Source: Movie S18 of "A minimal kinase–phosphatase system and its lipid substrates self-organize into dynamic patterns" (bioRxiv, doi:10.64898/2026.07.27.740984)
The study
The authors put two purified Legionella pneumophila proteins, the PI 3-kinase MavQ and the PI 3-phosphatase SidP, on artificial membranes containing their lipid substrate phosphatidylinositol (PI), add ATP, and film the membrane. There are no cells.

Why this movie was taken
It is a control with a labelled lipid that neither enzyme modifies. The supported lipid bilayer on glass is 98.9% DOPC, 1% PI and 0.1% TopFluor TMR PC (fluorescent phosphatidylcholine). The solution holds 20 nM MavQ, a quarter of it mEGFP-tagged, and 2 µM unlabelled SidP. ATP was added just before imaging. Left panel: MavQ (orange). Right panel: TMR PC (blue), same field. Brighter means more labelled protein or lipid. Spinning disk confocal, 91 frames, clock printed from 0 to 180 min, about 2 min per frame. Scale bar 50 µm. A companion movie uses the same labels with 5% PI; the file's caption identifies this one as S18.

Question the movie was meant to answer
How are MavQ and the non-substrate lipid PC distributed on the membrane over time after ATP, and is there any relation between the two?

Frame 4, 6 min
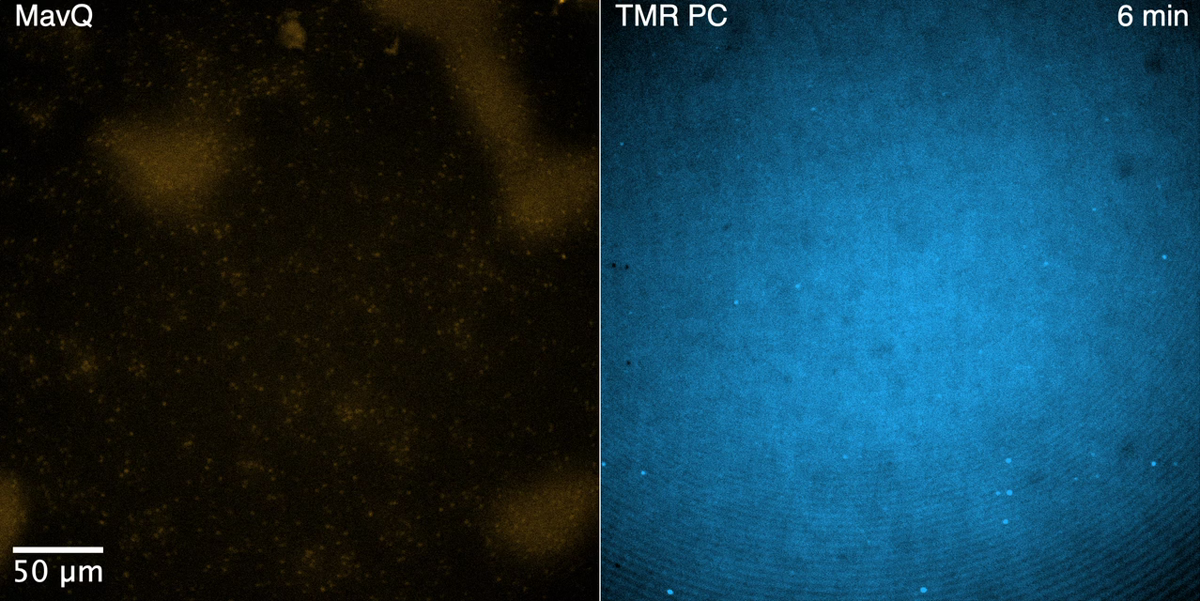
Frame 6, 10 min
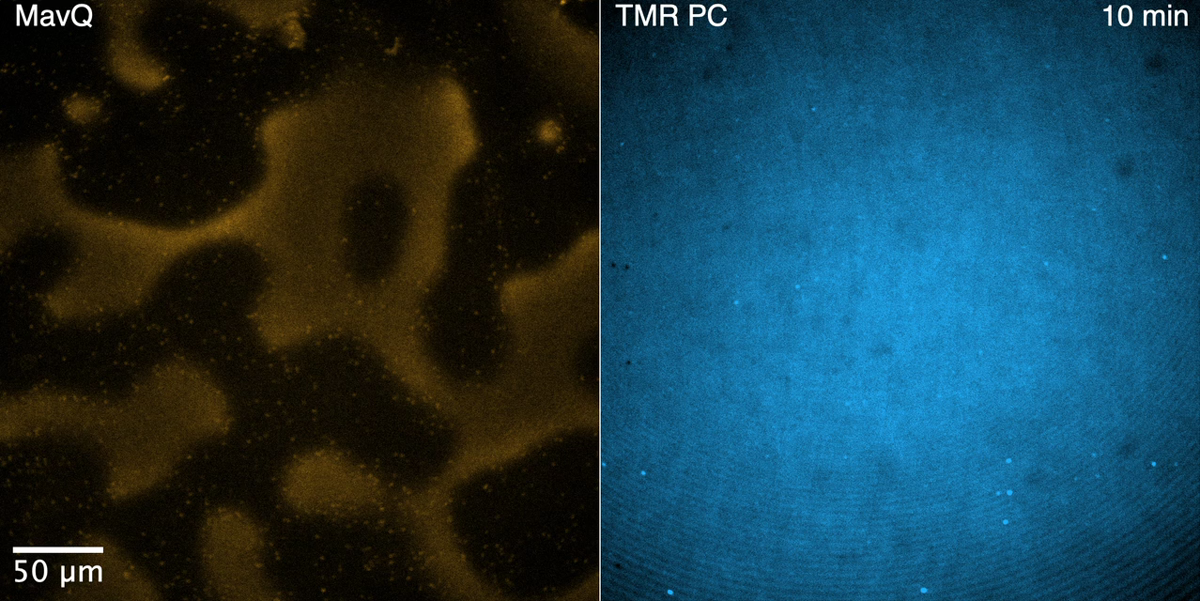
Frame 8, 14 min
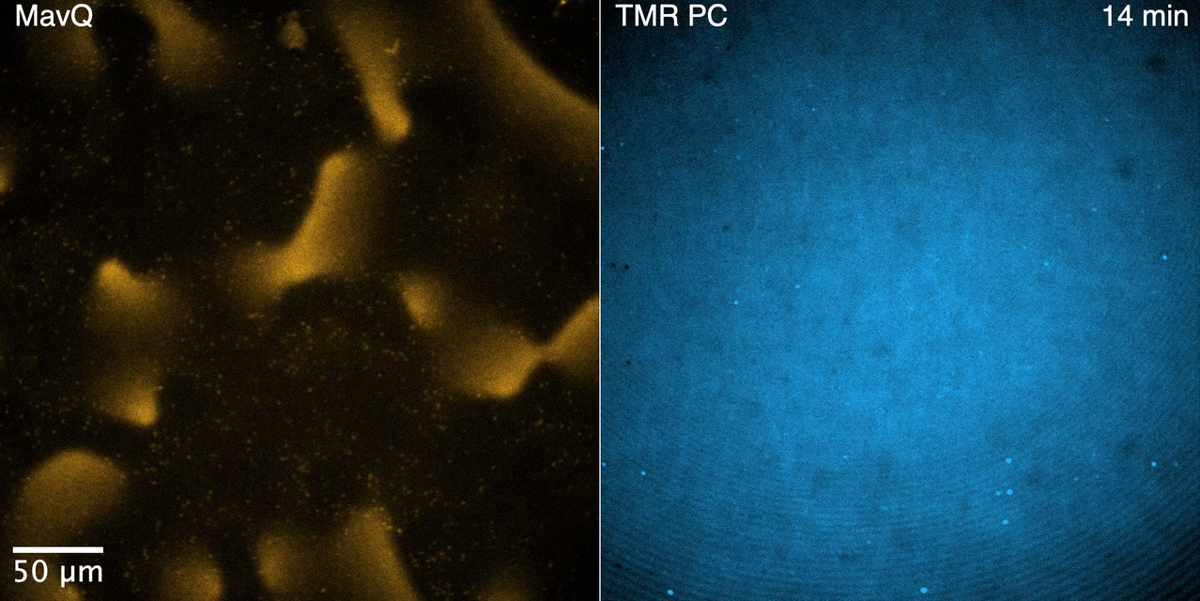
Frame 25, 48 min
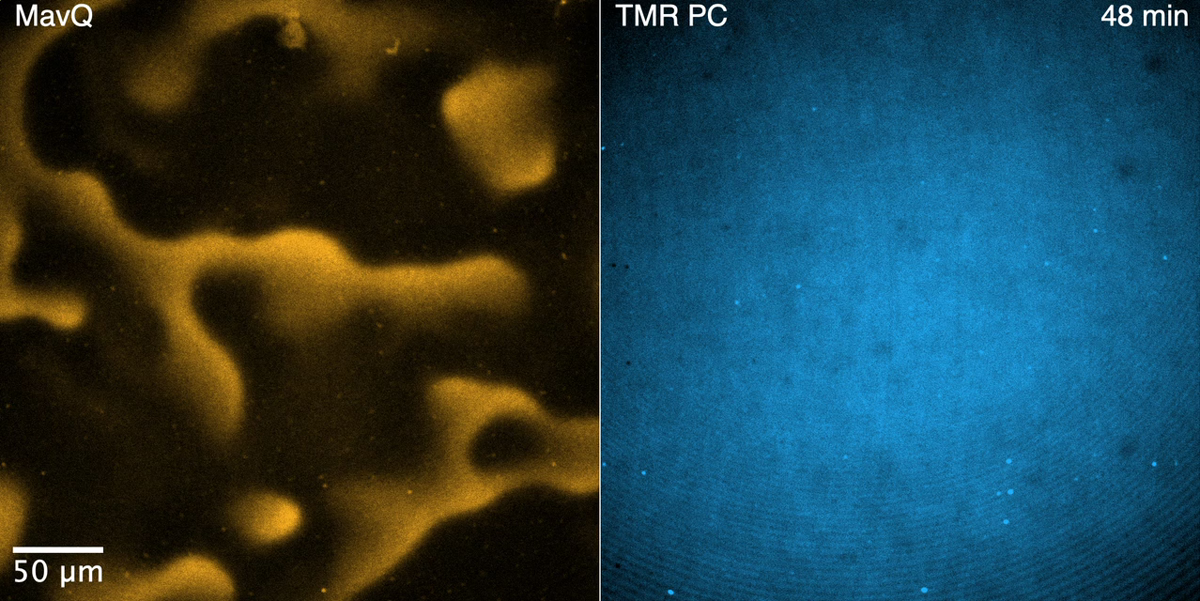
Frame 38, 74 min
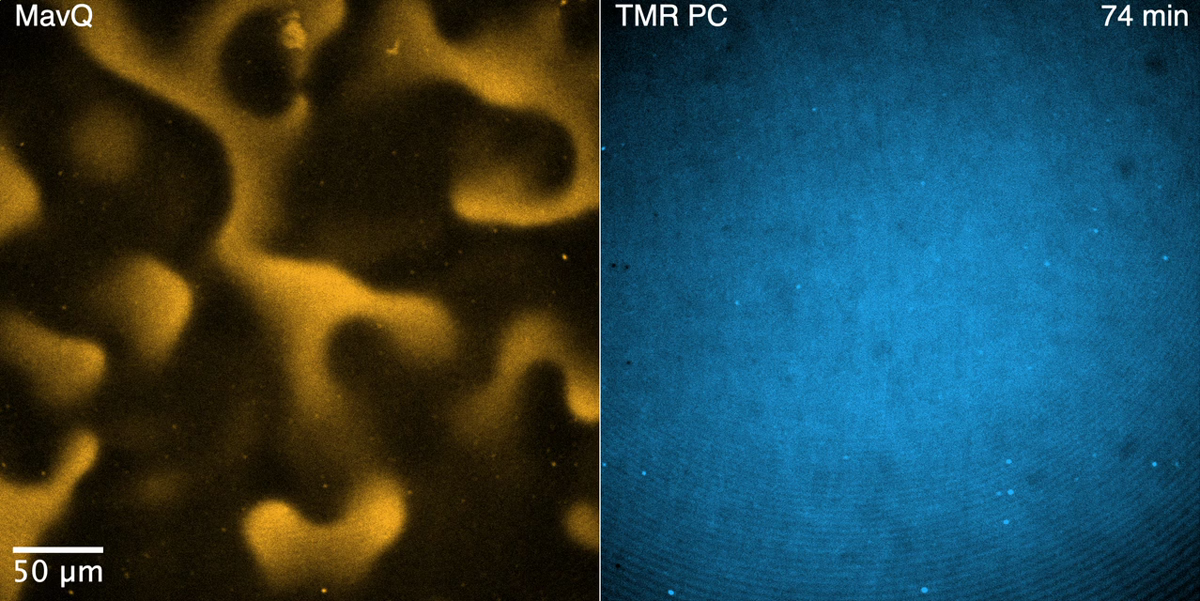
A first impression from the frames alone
A lipid that neither enzyme modifies carries a faint travelling negative of the MavQ wave. PC looks even by eye, but the measurements in the notes give a dip of about 0.5% at 6 min, 1% at 10 min, 2% at 48 min and 1.4% at 180 min. It follows current MavQ position and recovers within a frame or two. A passive lipid would be expected to stay flat. Crowding by bound protein, sideways lipid transport by protein gradients, displacement by lipids gathered under MavQ, or a small optical or dye-environment effect could each cause it. The dip shrinks late as crest-to-gap contrast falls, which fits dependence on MavQ density.

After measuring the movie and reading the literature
Protein waves push away an ordinary membrane lipid
Wherever the travelling MavQ protein bands sit, a fluorescent membrane lipid that neither enzyme modifies is about 1-2% dimmer, and the paper already reports and plots this as weak exclusion.

What could not be tested comes first: no movie has untagged MavQ, lifetime data or an inert protein of equal density, so the cause of the dip is inferred.

MavQ and SidP form travelling bands on a bilayer. Movie S18 adds a fluorescent phosphatidylcholine that neither enzyme modifies, and its panel looks even. The first reader reported a faint moving negative of the MavQ pattern. That is seen: the lipid is anticorrelated with MavQ in 88 of 88 frames, median r -0.26, while pairing it with MavQ an hour away gives 41 of 88 negative and a median of zero. The dip is -0.8% at 6 min, -1.3% at 10 min, -1.8% at 48 min and -1.6% at 180 min, against a shifted-position null of -0.02%, sd 0.32. It is strongest in the same frame and mostly gone within one to two. It is graded with MavQ, and declines late, but not in strict proportion: dip per unit contrast falls early, and the frame-wise correlation weakens from -0.84 to -0.42. The percentages come from display-scaled video and may be about twofold too high (inference).

The companions agree. PC at 5% PI and a far-red PE at 1% and 5% PI are negative in 263 of 264 frames. TMR PI is negative in 87 of 88 frames at 5% PI and positive in 88 of 88 at 1%. A dye that can go either way is not simply darkened by MavQ, though a small darkening could be hidden. Displacement by gathered PI is unlikely as the main cause, because the dip persists where TMR PI is itself depleted. I put real exclusion at about 80%. Crowding and gradient-driven transport cannot be told apart.

The paper already says this. It states that PC and PE 'remained weakly excluded' at 1% PI, citing this movie, plots it in Fig. 3G, and attributes the exclusion to steric repulsion or diffusiophoresis. The wider kind is known: a review says MinDE waves shift labelled lipids very weakly (PMC6803595), and MinDE waves make anticorrelated waves of unrelated membrane proteins (PMC6158289).

One detail I did not find in the paper: lipid patterns sit 0.5-2.5 µm rearward of MavQ in 6 of 6 movies, clear of zero in 5. Drag of a diffusing lipid or a delay between colour channels would both do this, and the acquisition order is not given. I do not claim it.

The observation is real, the interpretation reasonable, and the result is the authors' own. What is added is numbers, a time course and controls.

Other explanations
1. Optical or dye-environment effect (quenching, index, absorption): about 15%. For: only 1-2%, intensity only, mEGFP always present. Against: two spectrally distant dyes show it; TMR PI at 1% reverses. GFP bleed-through would brighten, not dim (established knowledge).
2. Displacement by PI/PI3P gathered under MavQ as main cause: about 4%. For: TMR PI is enriched in S16. Against: PC and PE also dip at 5% PI, where TMR PI itself dips. It may still contribute at 1% PI.
3. Compression, drift, bleaching or analysis artefact: under 1%. Unrelated-time, rotated and shifted pairings average zero; the panels are separate image areas.
4. Specific action of the enzymes on PC: under 1%; PE behaves alike.

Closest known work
Nearest: the source preprint (PMC13483921; read as its supplement PDF and figures): same finding, same movie.
PMC6803595 (MinCDE review; passages opened): MinDE waves shift labelled lipids 'albeit very weakly', citing Shih 2019, and the dye may emphasise it. Nearly the same phenomenon in a different protein system.
PMC6158289 (Ramm 2018; passages opened): MinDE waves make anticorrelated waves of unrelated membrane proteins and lipid-anchored streptavidin; proteins rather than a phospholipid.
Shih 2019 and Ramm 2021 were not found by search and not opened.
Left as new: only numbers, a time course and null controls.

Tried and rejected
- Bow wave ahead of the front: +0.67% ahead against +0.37% behind, but MavQ is also lower ahead (73 against 95 units) and an instantaneous relation explains 93% of the profile.
- Drag length D/v: fits run from 60 µm to the scan limit of 300 µm; unconstrained.
- Late loss of the dip in S14: an artefact of my rolling background. With a fixed background it stays at -4.56% (frames 61-80) and -3.55% (81-91). In S19 it does fall to -0.06% as MavQ becomes uniform; in S15 to -1.08%.
- Strict proportionality to MavQ contrast: not supported.
- True percentage, and comparing sizes between movies: not recoverable from display-scaled video.

